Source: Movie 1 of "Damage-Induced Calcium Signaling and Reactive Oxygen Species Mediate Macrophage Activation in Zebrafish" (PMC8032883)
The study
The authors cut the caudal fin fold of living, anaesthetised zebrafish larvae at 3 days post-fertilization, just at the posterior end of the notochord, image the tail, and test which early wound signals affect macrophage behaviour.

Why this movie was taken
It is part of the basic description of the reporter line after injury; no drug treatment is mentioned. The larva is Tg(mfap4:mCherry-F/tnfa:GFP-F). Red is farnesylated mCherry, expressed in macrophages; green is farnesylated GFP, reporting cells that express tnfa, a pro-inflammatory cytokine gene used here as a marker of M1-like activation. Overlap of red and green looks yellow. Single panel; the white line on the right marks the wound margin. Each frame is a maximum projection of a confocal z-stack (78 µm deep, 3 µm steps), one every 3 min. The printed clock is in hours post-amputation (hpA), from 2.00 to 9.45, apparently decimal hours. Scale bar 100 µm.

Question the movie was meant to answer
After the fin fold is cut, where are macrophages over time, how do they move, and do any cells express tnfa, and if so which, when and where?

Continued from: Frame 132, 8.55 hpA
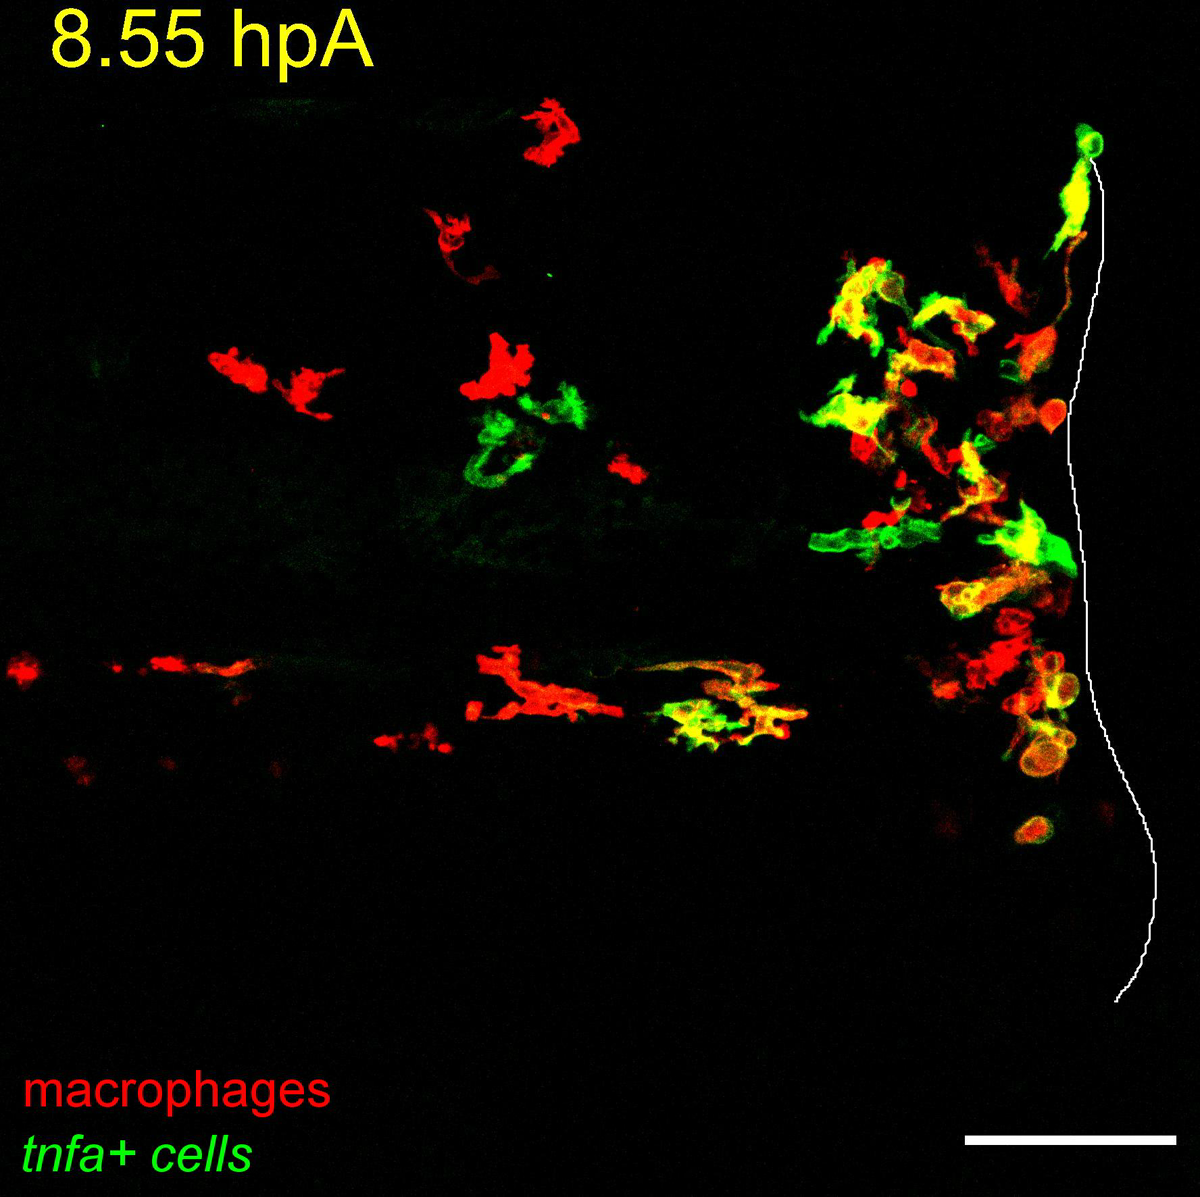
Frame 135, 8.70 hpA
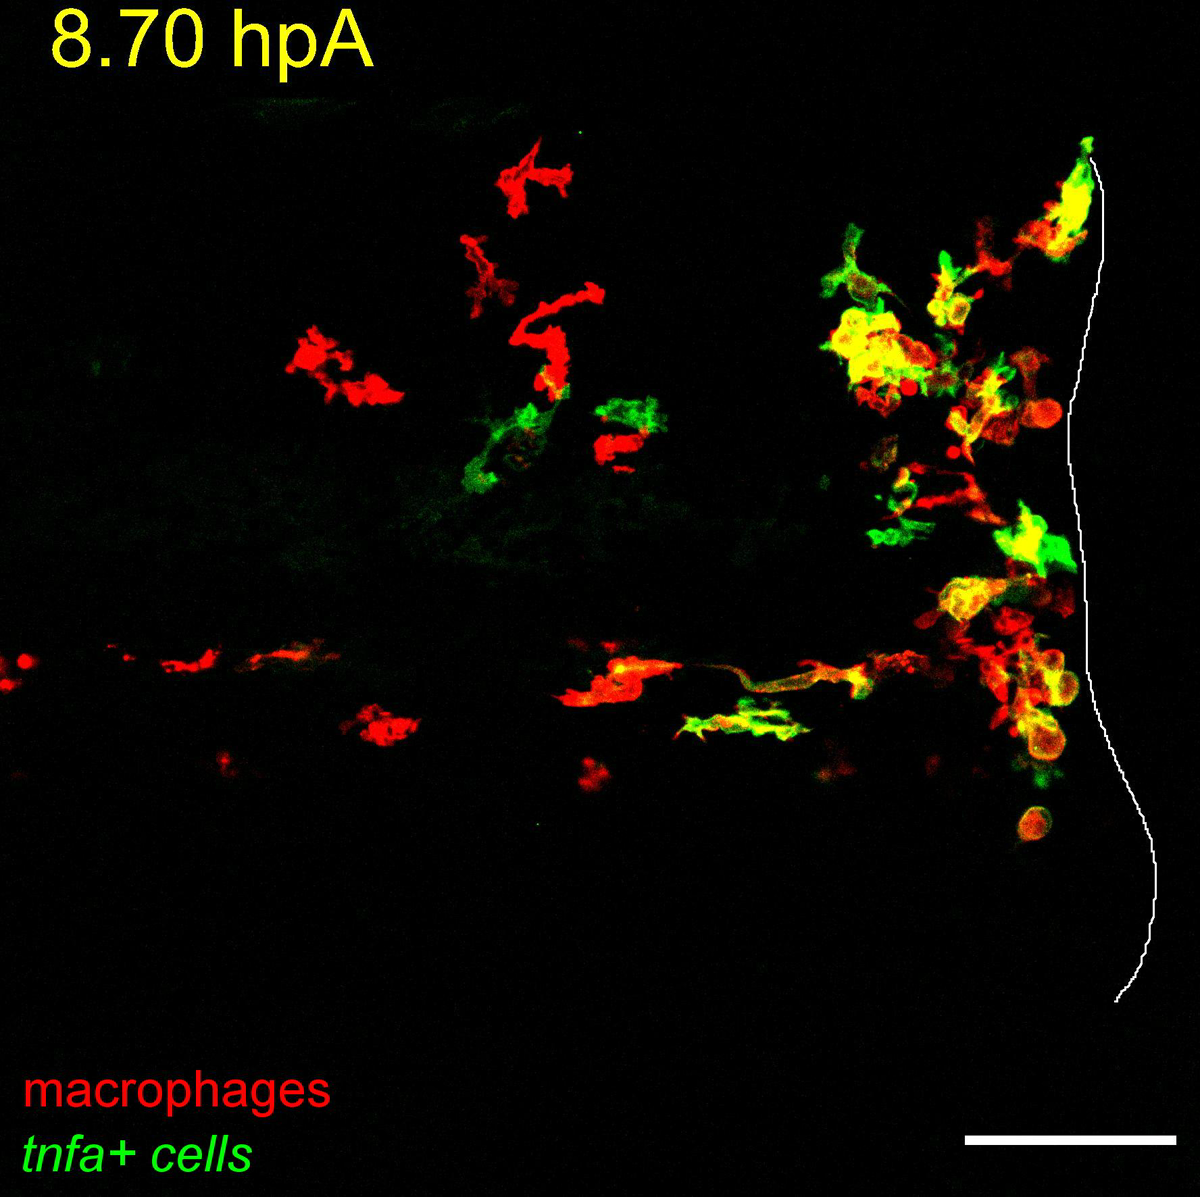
Tnfa-expressing macrophages that had drifted from the cut regroup instead of dispersing. In the dorsal cluster, at least three double-positive cells draw into a compact mass about 50 µm across within 9 min, roughly 90–100 µm from the margin, while a fainter one protrudes dorsally. The loosening in the last note was therefore brief. Their convergence could reflect adhesion or shared local attraction.

At the edge, the mCherry-rich macrophage goes back the way it came: its body moves about 55 µm along the thin strand and rejoins the dorsalmost GFP-F-bright cell within 9 min. Its slide toward the axis was thus an excursion on a tether, and the retained contact may have guided its return.

Ventrally, the bunch proves temporary too: a double-positive macrophage stretches to about 80 µm along the axis, its front advancing some 50 µm toward the band, and its mCherry-only follower covers about 35 µm. Another double-positive cell is lost from view, perhaps by overlap or depth.

Farther forward, a GFP-F-rich cell advances about 35 µm and meets an mCherry-only macrophage that barely moves.

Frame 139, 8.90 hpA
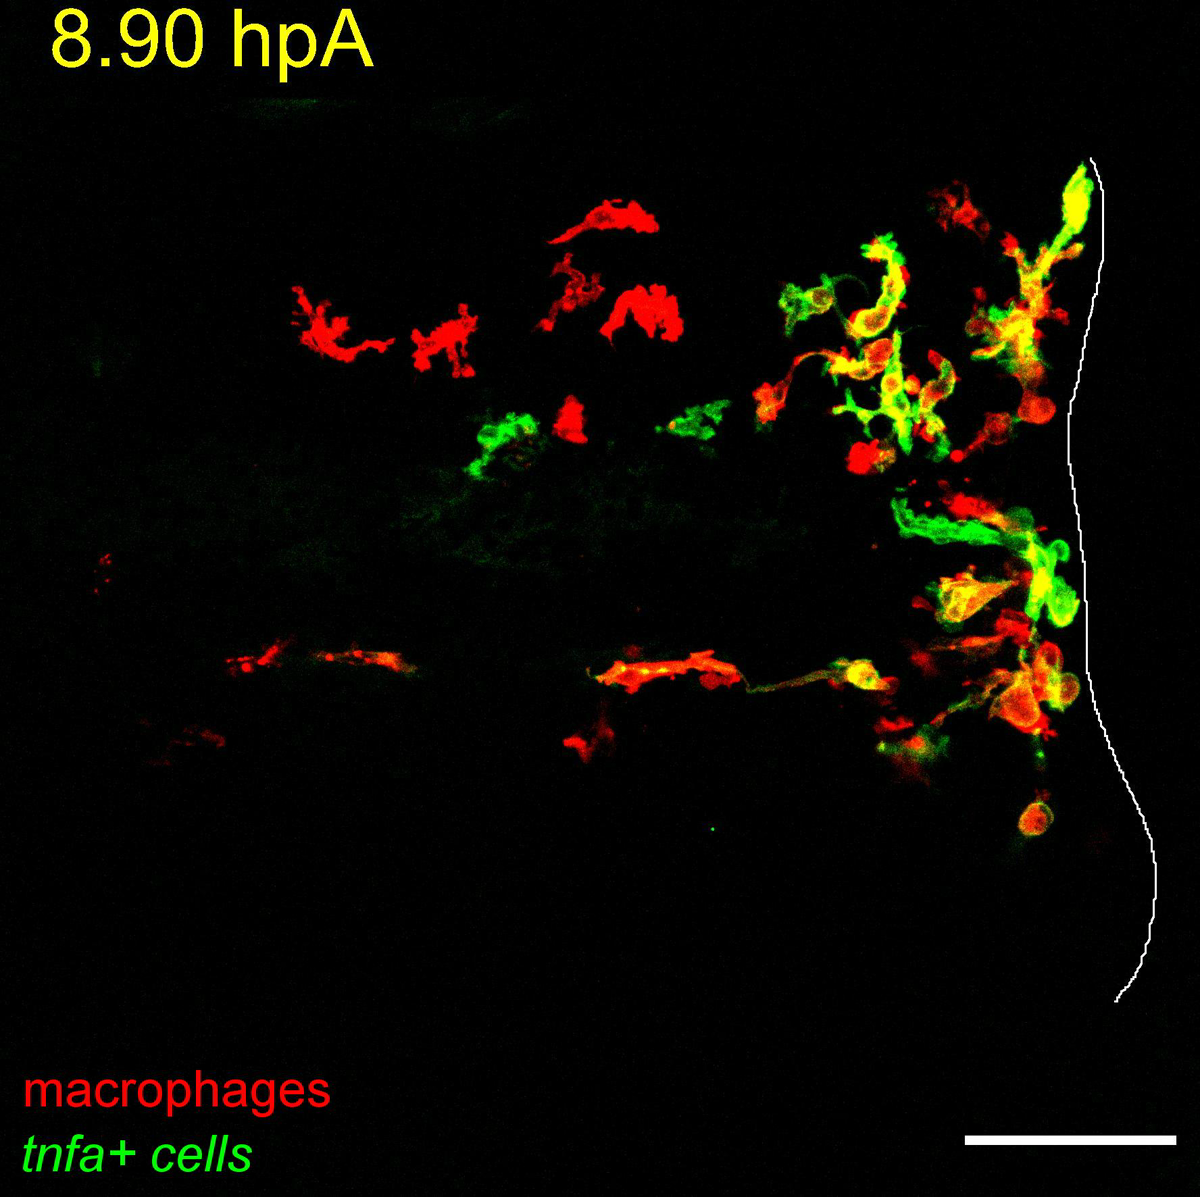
The dorsal tnfa-expressing cluster proves transient: within 12 min its compact mass opens into at least four separate cells spread over about 100 µm, so its members had neither fused nor stuck firmly. One mCherry-rich macrophage pulls away from the cut on a thin tail, and the fainter double-positive cell drifts anteriorly too. Another double-positive macrophage instead moves about 45 µm dorsally along the edge and reaches the dorsalmost cell. Dispersal is therefore local reshuffling, not clear departure. An mCherry-rich cell settles against the speckled body, which persists, so contact still brings no visible uptake.

Near the axis, the GFP-F-rich cell elongates to about 60 µm and touches the GFP-F-bright macrophage at the cut.

Recruitment continues: three dorsal mCherry-only macrophages advance about 40–50 µm (roughly 4 µm/min). A fourth retreats about 25 µm as its GFP-F-rich companion moves posteriorly, ending their association. Ventrally, the stretched leader stalls and its follower reaches its tail; a second double-positive cell thins and fades, perhaps leaving the imaged depth.

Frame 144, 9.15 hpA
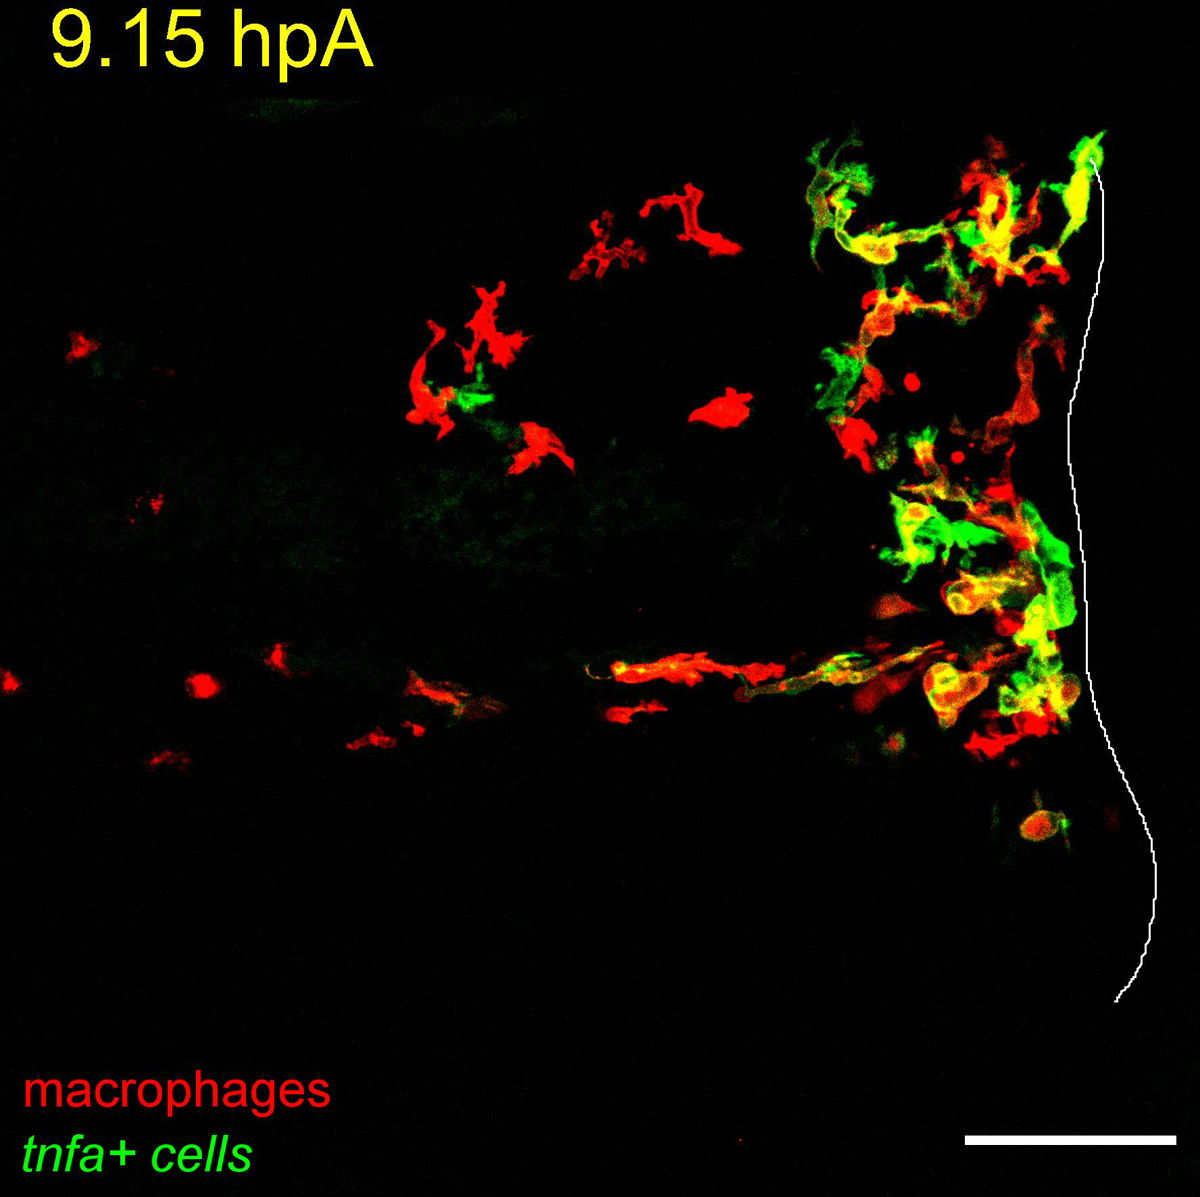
Recruited tnfa-expressing macrophages redistribute along the wound, replacing the dorsal cluster with a loose chain. One double-positive member crawls about 55 µm toward the axis in 15 min (roughly 4 µm/min) and joins the GFP-F-rich cell there. The fainter one moves about 50 µm into the dorsal fin fold, while its neighbour stretches a process toward the edge cells. An mCherry-rich macrophage also elongates parallel to the cut. Spacing after contact, or guidance along the tissue, could produce this spread.

The round mCherry body reappears once covering cells leave, again showing that overlap can mimic uptake.

Recruitment continues in mixed reporter states: a GFP-F-rich cell without clear mCherry reaches the chain after covering about 65 µm, mostly in the last 9 min (roughly 7 µm/min), and mCherry-only macrophages advance about 40–55 µm. Farther forward, another GFP-F-rich cell backs about 25 µm and meets two mCherry-only macrophages. Ventrally, more macrophages appear anteriorly, while the double-positive leader apparently stretches into the band; overlap there could exaggerate its length.

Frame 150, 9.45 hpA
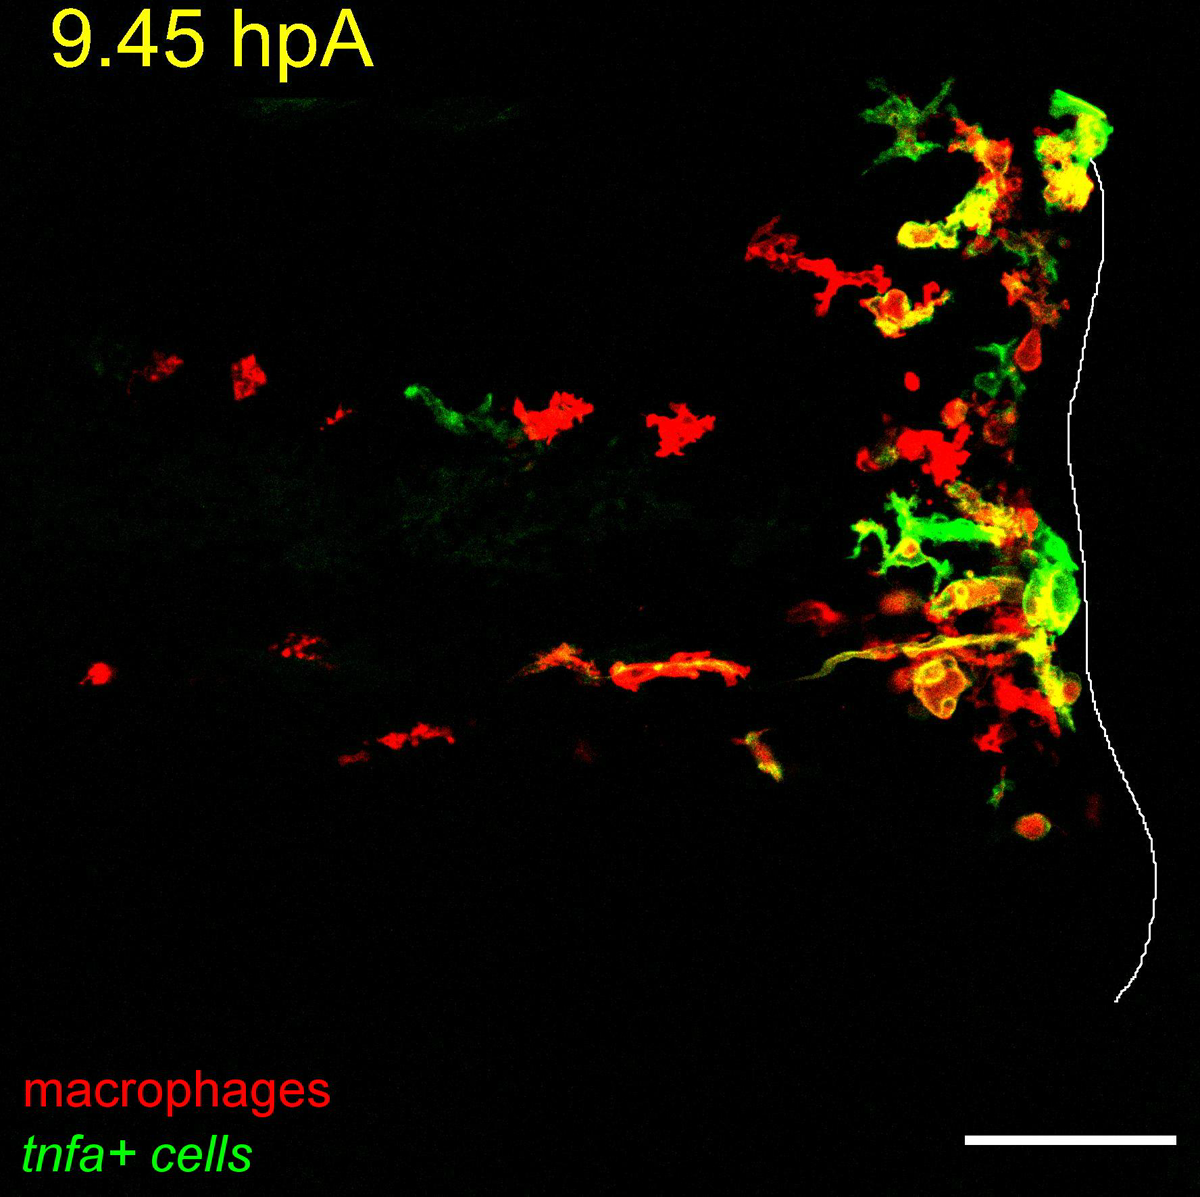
Recruitment is still running when the movie ends, so the response at the cut has neither stabilised nor resolved by 9.45 hpA. One mCherry-only macrophage covers about 50 µm in 6 min (roughly 9 µm/min), then slows as it packs against an mCherry-rich resident, apparently trading travel for contact. Two more advance about 75 µm dorsally, the leader touching double-positive cells. The GFP-F-rich cell passes through the chain and ends about 35 µm from the margin, so joining it was only a stopover.

The chain regroups: a stretched double-positive macrophage pulls in toward the edge, and dorsal edge cells compact together. The elongated mCherry-rich macrophage shortens into a teardrop.

Farther forward, an mCherry-only macrophage leaves its GFP-F-rich companion, covering about 90 µm, while that cell makes little net progress. Ventrally, the double-positive leader spans about 110 µm into the band, overlap permitting, and its follower stalls.

Activation now differs by place: about half of the macrophage area within 100 µm of the cut carries clear GFP-F, against only about 2% beyond 200 µm, so the cells still arriving are mostly tnfa-negative. Expression at the wound remains mixed and does not dictate movement.

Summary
Macrophages respond to the fin-fold cut by crawling to it, lingering and reshuffling there, while a subset switches on tnfa. At 2.00 hpA only a few lie near the margin, among mCherry-positive debris, and a cluster waits about 300 µm forward. A faint GFP-F cell without mCherry crosses from the cluster to the debris first (2.2–2.7 hpA). One fin-fold macrophage gains GFP-F from about 2.35 hpA and is strongly double-positive by 2.8, still some 260 µm away. Projected mCherry-F area within 100 µm of the cut rises from about 1,200 µm² at 2.00 hpA (partly debris) to 3,000 at 4.85, 7,800 at 7.40 and 10,400 at 9.45; the area beyond 200 µm falls from about 7,100 µm² at 6.75 to 2,000 at the end.

Cells travel mainly along the dorsal and ventral sides of the body axis, commonly at 4–7 µm/min, with pauses, reversals and contacts. At the wound they shift along the edge and make short excursions, so retention is dynamic. Recruitment continues to 9.45 hpA, with no resolution. In other work, wound-derived signals attract inflammatory cells [PMC3629559]; this movie shows the movement but not the signals.

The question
The movie answers where and how macrophages move clearly, and tnfa expression partly. They go from few and scattered (2.00 hpA) to an almost continuous band within roughly 100 µm of the cut (6.40–7.40), still growing at 9.45. They crawl amoeboidly, mostly posteriorly but with reversals.

Many macrophages become double-positive: first clearly en route (2.35–2.8 hpA), then at the wound and forward. The clearly GFP-F-positive share of macrophage area within 100 µm of the cut rises from almost none to about 20% at 4.85, 40% at 6.40 and 55% at 7.40 hpA, then stays near half. Beyond 200 µm it is 30–40% at 4.85–6.40 but fluctuates lower afterwards and is only about 2% from 8.90. Activation therefore starts patchy and ends concentrated at the wound, with mostly tnfa-negative cells still arriving. Some GFP-F cells lack clear mCherry. GFP's delay obscures when and where transcription starts, and one larva without an uncut control cannot prove wound dependence, although in other work this tnfa reporter was undetectable in intact fins [PMC4521581].

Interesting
1. Some macrophages show GFP-F before reaching the wound, as also reported with a related macrophage line [PMC4521581]. A far-reaching signal, or prior activation, could explain this. I am confident of the position, unsure of the trigger. Test: image the same larvae before cutting, and photoconvert forward cells to learn whether they become the double-positive cells at the cut.

2. Motile GFP-F-rich cells lack clear mCherry (crossing to the debris before 2.7 hpA, on the axis at 6.40 and 7.40, beside the cut at 9.45). They could be low-mfap4 macrophages or neutrophils; thin or stationary ones could be stromal or epithelial. I am confident of the reporter mismatch, not of identity. Test: add mpeg1 or mpx reporters, or sort and sequence them.

3. Debris outlasts many macrophage contacts. One round mCherry body persists throughout; another is ringed by a hollow macrophage at 7.20 hpA and exposed again in place by 7.40; a third shrinks to about a quarter of its projected area by 7.0 without visible uptake. Hollow outlines are therefore weak evidence for phagocytosis, since membrane-targeted reporters also ring rounded cells. I am confident that the two bodies persist past contact, unsure whether the ringing was a failed uptake or overlap. Test: label dying cells and acidic compartments, and examine single optical sections at shorter intervals.

